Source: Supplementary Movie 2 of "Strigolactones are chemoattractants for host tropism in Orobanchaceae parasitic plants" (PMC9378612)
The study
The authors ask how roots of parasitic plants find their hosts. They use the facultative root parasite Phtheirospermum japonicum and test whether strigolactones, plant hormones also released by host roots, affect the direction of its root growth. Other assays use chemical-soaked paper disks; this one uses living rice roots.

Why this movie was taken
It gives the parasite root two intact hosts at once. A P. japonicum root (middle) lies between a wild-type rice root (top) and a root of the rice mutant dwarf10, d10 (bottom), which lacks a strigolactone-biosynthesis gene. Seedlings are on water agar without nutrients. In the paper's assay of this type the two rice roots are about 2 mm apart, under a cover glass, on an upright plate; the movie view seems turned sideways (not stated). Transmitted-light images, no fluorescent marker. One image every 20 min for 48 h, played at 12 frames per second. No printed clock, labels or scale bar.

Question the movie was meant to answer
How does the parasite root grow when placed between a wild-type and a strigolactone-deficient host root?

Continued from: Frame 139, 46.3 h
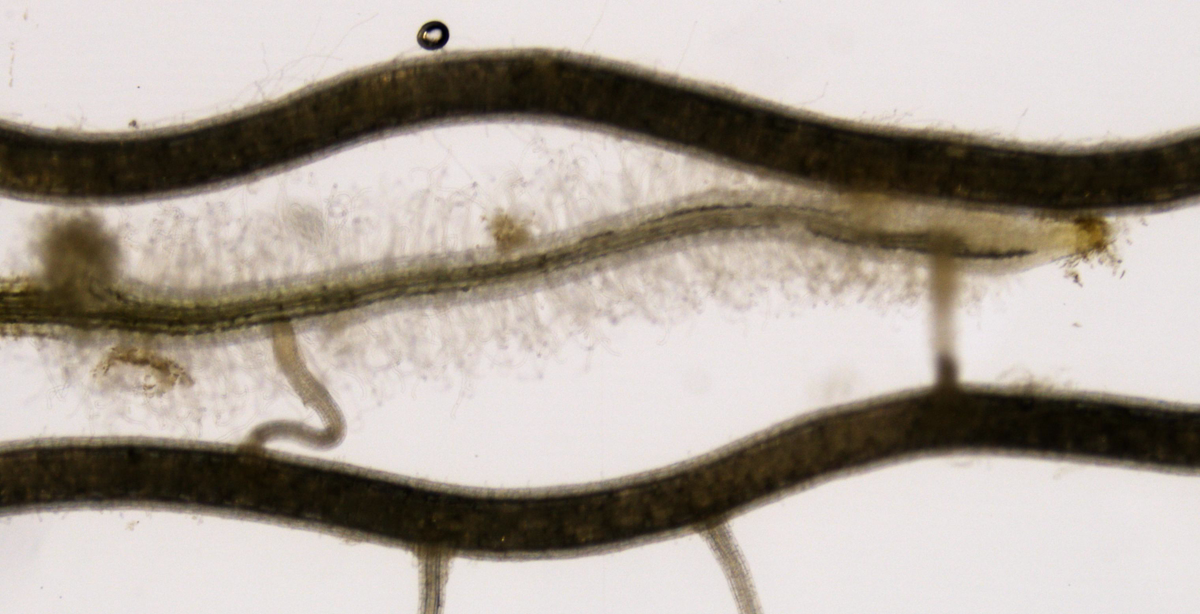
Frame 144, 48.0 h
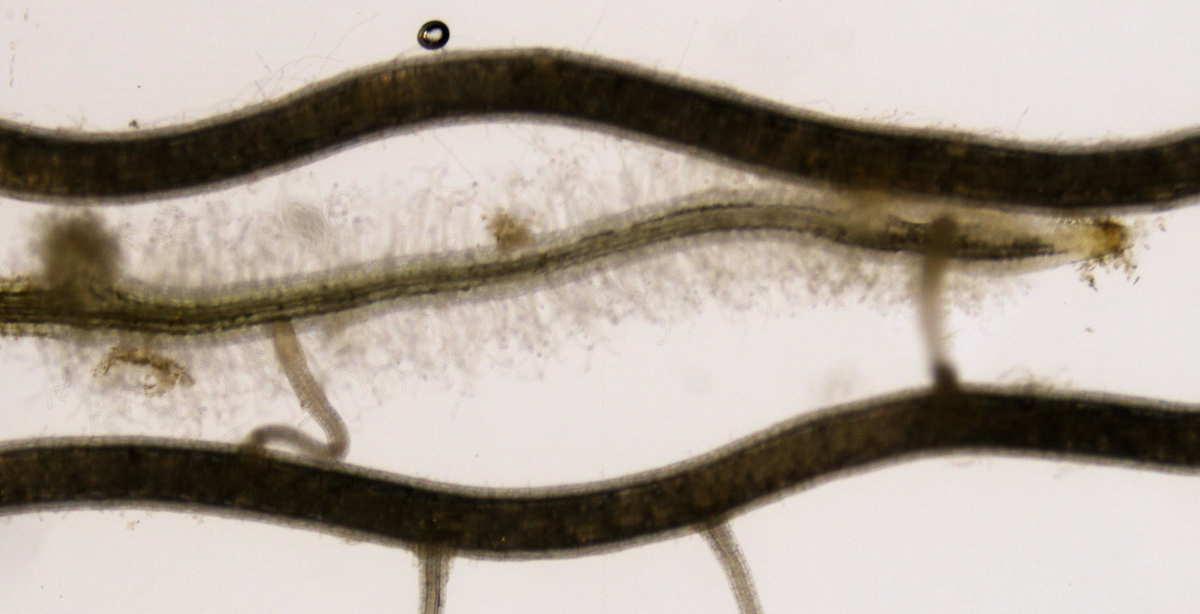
The parasite root ends the movie still alongside its wild-type host and still growing slowly. If the hosts are 2 mm apart, its tip advances about 0.06 mm per hour, so growth has not slowed further. The apex stays nearly level where the wild-type root curves away.

The dark lines near the tip have spread into broken, irregular patches, especially beside d10's crossing lateral. Gas spreading between cells explains this best; pressure from the lateral might contribute.

That fourth lateral has bowed, and its tip has advanced further across the parasite, now overlapping most of its width, so it is still elongating at a different depth. Its neighbour, the third lateral, folds further with its tip still held. Neither meeting shows a haustorium. The host-facing patch against the wild type has darkened a little more and remains a probable young haustorium, while the older hairy dome is little changed and still meets the wild-type root.

The approach, renewed turning and prolonged association fit attraction to wild-type strigolactone, but one root without swapped hosts or added hormone cannot exclude other cues.

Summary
The parasite root steers by elongating one flank more than the other just behind its tip, while the tissue behind matures and grows hairs. It started nearly midway between the hosts and grew almost straight until about 5 h. It began correcting its slant by 7.4 h and had bent about 10° toward the wild type by 10.4 h. The bend partly relaxed after 14 h, then resumed, and the tip reached or nearly touched the wild-type root by 22.2 h.

It then levelled along that host, swung briefly away around 30 h, returned by 34.2 h and stayed alongside to 48 h. If the hosts are 2 mm apart, advance rose from 0.1 to 0.2 mm per hour before arrival, held near 0.16 for about three hours afterwards, then fell gradually to about 0.05. Meanwhile a hairy dome, probably a prehaustorium, rose from the flank facing the wild type, and its hairs reached that root by about 28–31 h. d10 put out four lateral roots, two of which reached the parasite. In other work, this species' roots grow toward host strigolactones perceived through KAI2d proteins (PMC9397475). Such perception feeding into auxin distribution is a plausible steering mechanism, but neither hormone is visible here.

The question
The parasite root grows toward the wild-type host and then follows it, never turning lastingly toward d10. The movie answers this clearly for this root: compare the central start at 0.0 h, the bend at 10.4 h, arrival at 22.2 h, and the return and continued association at 34.2 and 48.0 h. It answers only partly why. Strigolactone attraction fits, and the renewed turns argue against a chance slant. However, host curvature, touch, an air pocket beside d10 early on, gravity and other exudates could contribute. With one root, unswapped hosts and no added hormone, the cause cannot be isolated.

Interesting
1. A dome formed on the parasite's wild-type-facing flank from about 10–16 h, before any visible contact, then grew a dense hair coat that reached the host by about 28–31 h. It is probably a prehaustorium induced by diffusible host compounds. Confidence is fairly high from its shape, hairs and timing, but attachment is not shown. Haustorial reporters, such as *YUC3*, or sections would test it.

2. Four laterals emerged from d10 but none from the wild type in view. In rice, primary lateral-root density did not differ between well-fed wild type and d10 (PMC6882917), but phosphate or nitrate shortage lowered it in the wild type and not in strigolactone mutants (PMC4246174), so nutrient-free agar might expose a difference. Confidence is low, because root age and field position could differ. Counting laterals on matched roots, with and without nutrients, synthetic strigolactone and the parasite, would test it.

3. The parasite slowed only some hours after reaching the wild type, and a local dense patch developed on its host-facing flank from about 38–40 h, well behind the tip. It may be a second haustorium, this time at contact. Confidence is moderate for the patch, low for its identity and for any link to slowing. Comparing roots meeting living hosts and inert fibres, followed by longer imaging and sections, would separate touch, host chemistry and nutrient limitation.

